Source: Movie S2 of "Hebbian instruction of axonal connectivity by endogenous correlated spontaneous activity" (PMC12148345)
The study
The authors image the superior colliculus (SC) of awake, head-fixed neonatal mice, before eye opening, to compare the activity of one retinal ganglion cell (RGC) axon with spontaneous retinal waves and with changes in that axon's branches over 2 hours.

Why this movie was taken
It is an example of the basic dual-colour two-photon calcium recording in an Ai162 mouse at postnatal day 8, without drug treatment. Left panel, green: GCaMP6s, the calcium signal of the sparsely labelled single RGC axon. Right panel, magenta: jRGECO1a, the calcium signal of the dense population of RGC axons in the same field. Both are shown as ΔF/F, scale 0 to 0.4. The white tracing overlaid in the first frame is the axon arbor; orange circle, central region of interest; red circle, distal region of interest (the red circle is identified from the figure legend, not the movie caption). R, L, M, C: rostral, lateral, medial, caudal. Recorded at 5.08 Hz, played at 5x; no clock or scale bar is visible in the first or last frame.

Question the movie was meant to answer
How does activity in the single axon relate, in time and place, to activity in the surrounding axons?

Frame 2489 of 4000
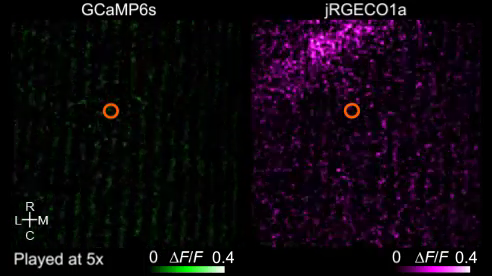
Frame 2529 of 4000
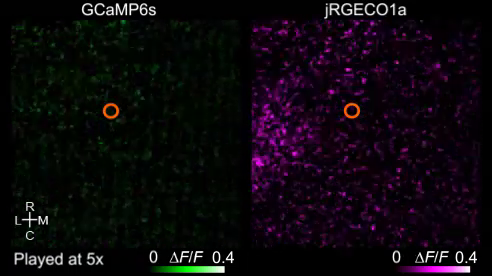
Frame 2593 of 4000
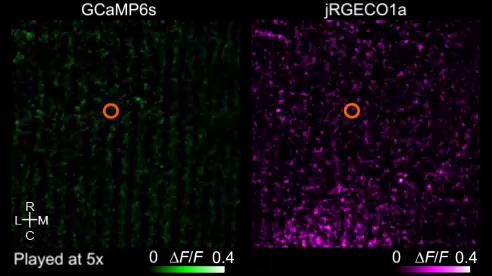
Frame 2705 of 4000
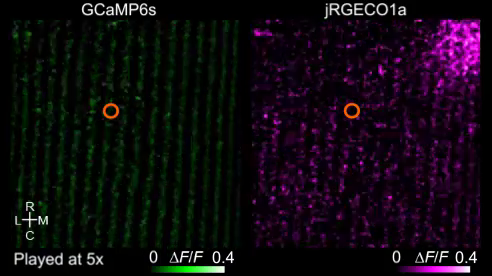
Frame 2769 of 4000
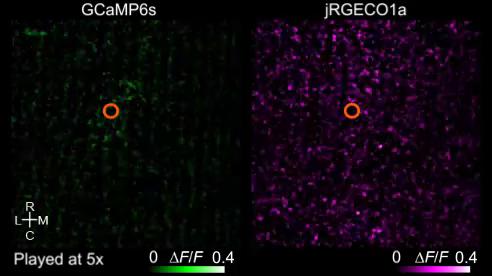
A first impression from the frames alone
A retinal wave appears to circle the unrecruited core and re-enter the rostral tissue where it began, about 45 s later. Seen: neighbouring axons are active in sequence in a rostral-to-lateral band (2489, 2510), laterally (2529), caudally (2593), caudomedially (2624), rostromedially (2705), and rostrally down to the core (2738). The core stays quiet until the end. The notes found no gap in space or time, although the medial segment is weak. Some rostral axons active near 2489-2510 are active again at 2738. Established: stage II waves leave refractory tissue behind, which normally prevents immediate re-excitation. Inference: this resembles re-entry around an inexcitable or unrecruited patch, with a loop time close to the recovery time. It would give one patch of colliculus two activations from a single event and reverse the local order of firing. A second wave starting rostromedially could produce the same flare.

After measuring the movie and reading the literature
A retinal wave circles a silent patch
In one event in one newborn mouse, a wave of spontaneous activity from the eye appears to run almost a full circle around a silent patch of midbrain and then re-excite part of the tissue it crossed first, but one side of the path lies at the edge of the picture, so a second wave cannot be ruled out.

The tests that would settle this could not be run. They need whole-colliculus or whole-retina imaging of the same event, raw frames and a trusted clock. What follows rests on one event: 1 of 17 scored wave epochs in three movies, and 0 of 5 other movies.

Retinal waves leave recovering tissue behind them, so a patch of colliculus normally receives one volley per wave. The reader suggested that one wave circled a silent patch and came back. The pixels bear this out as a description, with two corrections.

Axons at the rostral edge fire first (frame 2493), then lateral, caudal, caudomedial, medial and rostromedial axons, and rostral axons again at 2731. Some cluster is active in every sampled frame. The mean angle of activity advances through 323 degrees without reversal, while the centre stays at baseline (0.008 dF/F, against 0.066-0.078 when other waves cross it). A straight wave also turns the angle, by about 180 degrees, but lights the centre. Strong rotation and a quiet centre each occur alone elsewhere; only this event combines them. About half of the first rostral band (53%) fires again, 238 frames later.

First correction: local order is not reversed. Both passes move caudalward. Second: the interval may not be 47 s. Fig. 1F plots this recording; its peaks fall on the movie's, but its time bar implies about 15.5 frames per second instead of 5.08. The interval is 47 s by the caption or about 15 s by the figure, on either side of a published model's refractory period of about 30 s. Any match of loop time to recovery time therefore has no firm basis.

Is it one wave? On the medial side the front is pressed against the field edge. A second wave could take over there: two others in this movie enter rostromedially, and S6 shows a similar order with a silent gap. The second pass is also brighter and faster than the first, which does not suit barely recovered tissue, though the first only grazed this area. Against coincidence, the handover is gapless and in phase. I put one connected wave at about 55% and strict re-entry at about 35%. Why the core was skipped is untested. The wave dies after its return.

The text searched and figures viewed do not mention looping; Fig. 1F shows the second pass as an ordinary peak. Supplementary figure images were not seen. Rotating spirals are a described regime of a retinal wave model. What is left as new is one apparent turn in vivo; I found no earlier report, within a limited search.

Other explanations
1. Second, independent wave entering rostromedially as the first fades at the medial edge: about 33%. For: brightness, speed, front partly out of view, S2 waves 1 and 3 also enter there, and the S6 sequence with a gap. Against: no gap and the right phase. With five or six events in 4,000 frames, a chance start within about 30 frames is roughly 4% (inference, chosen after seeing the event).
2. A larger front mostly outside the field that sends a branch back in, so the loop is not closed around this patch: about 10%. Not testable here; the wide-field movies are from different animals.
3. Artefact: under 3%. No duplicate frames, low noise, and the core responds well to other waves. Uneven gain does not create an order in time.
4. A plane wave giving apparent rotation: rejected for this event. In S2 the linear passages give 162-198 degrees with an active centre; here 262 degrees by the same measure with a dark centre. Neither feature is unique alone: S6 and S9 have 229-282 degrees with an active centre, and S6 2612-2724 and S9 855-932 have quiet centres (0.014, 0.012) with 163 and 91 degrees.

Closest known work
Nearest opened: PMC4256014 (Lansdell et al. 2014; passages read), a reaction-diffusion model of cholinergic waves. It lists stationary rotating spirals as one regime, when recovery is fast relative to the front, and gives an absolute refractory period of about 30 s. Same: a rotating front made possible by recovered tissue. Left as new: one apparent in vivo turn, in retinal axons in the colliculus, without a sustained spiral.
PMC2098868 (Godfrey and Swindale 2007; opened, keyword search only): activity-dependent refractory model; abstract says waves are non-repeating patches that tile the retina; no match for spiral, loop or re-entry terms.
PMC9938278 (starburst wave model) and PMC4861735 (glutamatergic wave review): openings only, not opened.
PMC12148345, the source (opened): plots the second pass as an ordinary wave.
Seven searches found no in vivo report of a looping retinal wave, but they cover open papers by title and abstract only; older whole-colliculus imaging papers were not retrieved.

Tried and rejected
Reversal of local firing order: rejected (both passes caudalward, 27 degrees apart). A dead core: rejected. A plane wave: rejected. The flare at 2703 as proof of a new wave: not decisive, because that corner is bright in waves 1 and 3. Refractoriness as the cause of the silent core: the preceding S2 wave through it was about 750 frames earlier, so simple refractoriness is unlikely; not tested further. Interval test: 40-50 s at 5.08 Hz is uncommon in S2 (30 of 1,038 intervals), but S6 and S9 re-fire some patches after fewer frames, so a second firing after 238 frames is not exceptional; S6 counts include vessel or motion-like flicker. Wide-field loops: rapid re-firing was found in 8 of 490 (S7) and 15 of 646 (S8) intervals under 60 file frames, mostly medial and partly flash-like, with no loop seen. Frame rate from wave speed (S2 about 4.1 um per frame): inconclusive.

